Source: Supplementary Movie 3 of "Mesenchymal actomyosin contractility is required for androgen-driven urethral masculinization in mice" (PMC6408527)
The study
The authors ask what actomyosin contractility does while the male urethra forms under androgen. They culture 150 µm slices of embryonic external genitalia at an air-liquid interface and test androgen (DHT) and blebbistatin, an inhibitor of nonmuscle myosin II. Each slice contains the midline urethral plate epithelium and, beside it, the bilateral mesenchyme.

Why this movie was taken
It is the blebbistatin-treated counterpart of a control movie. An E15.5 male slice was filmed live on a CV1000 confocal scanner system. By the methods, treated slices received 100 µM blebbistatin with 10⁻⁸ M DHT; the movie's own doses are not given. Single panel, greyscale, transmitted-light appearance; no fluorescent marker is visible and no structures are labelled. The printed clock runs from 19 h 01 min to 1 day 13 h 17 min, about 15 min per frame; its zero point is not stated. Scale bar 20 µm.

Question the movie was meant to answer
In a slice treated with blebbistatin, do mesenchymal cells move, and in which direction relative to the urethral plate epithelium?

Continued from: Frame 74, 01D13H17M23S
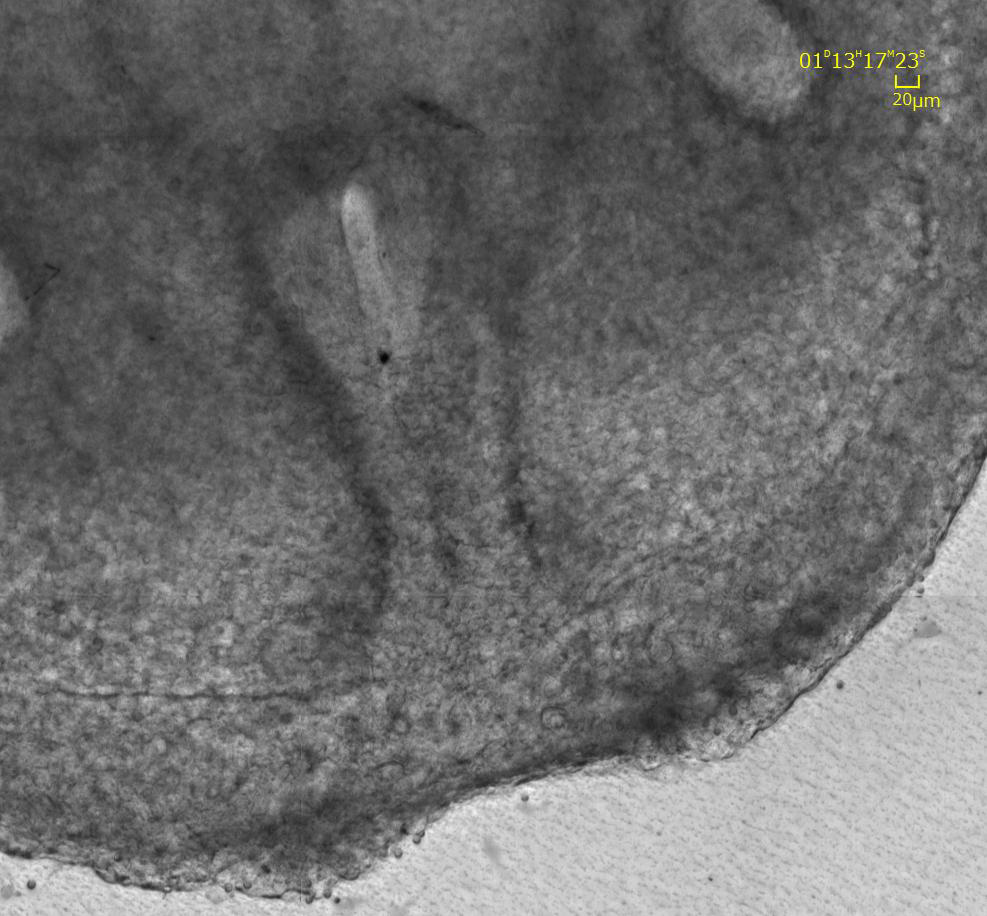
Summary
Androgen acts largely through the mesenchyme to help separate the urethral plate epithelium from the surface and form an internal urethra. Nonmuscle myosin II could supply the force; blebbistatin holds it in a state that binds actin weakly (PMC4886532). From 19 h 01 to 1 d 13 h 17, the mesenchyme kept rearranging locally, but its two flanks came only about 9 µm closer together and no bridge crossed between plate and surface.

The slice was slowly changing shape, not static. Near the plate's ventral end, border spacing fell from roughly 155–160 to 125–140 µm, mostly after 1 d 01 h and mostly because one border shifted inward; the lumen narrowed slightly, from about 30 to 25 µm. The ventral margin, including the indentation, spread outward by roughly 25–45 µm, fastest in the first hours. From about 1 d 01 h the outer epithelium darkened and its dark band broadened, with rounded bodies persisting along its edge, suggesting cell loosening, curling or culture damage.

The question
Mesenchymal cells move little here, and not together toward the plate. Relative to the plate, one flank crept inward by about 10 µm in eighteen hours and the other made no net approach, moving mainly toward the surface with the spreading margin. Supplementary Movie 2, which has the same length and nearly the same clock and which I take to be the control, looks very different. Measured the same way, its two flanks converge by about 95 µm, each moving 50–60 µm toward the midline, around 3 µm per hour. Its mesenchymal texture also turns over faster. The authors' tracked crops agree: trails in the control (Supplementary Movie 4) run toward the midline, while those in this slice (Supplementary Movie 5) are several times shorter.

So directed bilateral migration is strongly reduced in this slice, as expected if myosin II supplies its force. One slice per condition cannot exclude toxicity or differences in stage or slice level. Blebbistatin can be toxic in long experiments and precipitates above about 10 µM (PMC4886532), well below the 100 µM in the methods.

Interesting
1. The plate narrows on one side while its central dark streak recedes ventrally: the dorsal end by about 90 µm by 1 d 09 h, the ventral end by about 40 µm by the end. Plate tissue moves only 5–15 µm toward the surface, so the streak is not simply carried along. A closing apical seam or a changing focal depth could explain it. I am fairly sure of the narrowing, unsure of its cause. Z-stacks with membrane-labelled plate cells would separate these.

2. The ventral margin moves outward as the indentation softens. Lower cortical tension may let the slice relax and flatten; growth or ordinary culture spreading could do the same. The spreading is fairly certain, its cause is not. Compare slice thickness and proliferation with vehicle controls, and use a soluble blebbistatin derivative, because the original washes out poorly (PMC4886532).

3. Ring-like profiles, 15–20 µm across, persist inside the outer epithelium for hours without visible division, one of them for about nine hours to the end. They may be swollen cells or cells stalled in division, since blebbistatin blocks cytokinesis in cultured cells (PMC4886532). Confidence is low. Histone and membrane reporters, phospho-histone H3 and cleaved caspase-3 would distinguish them.

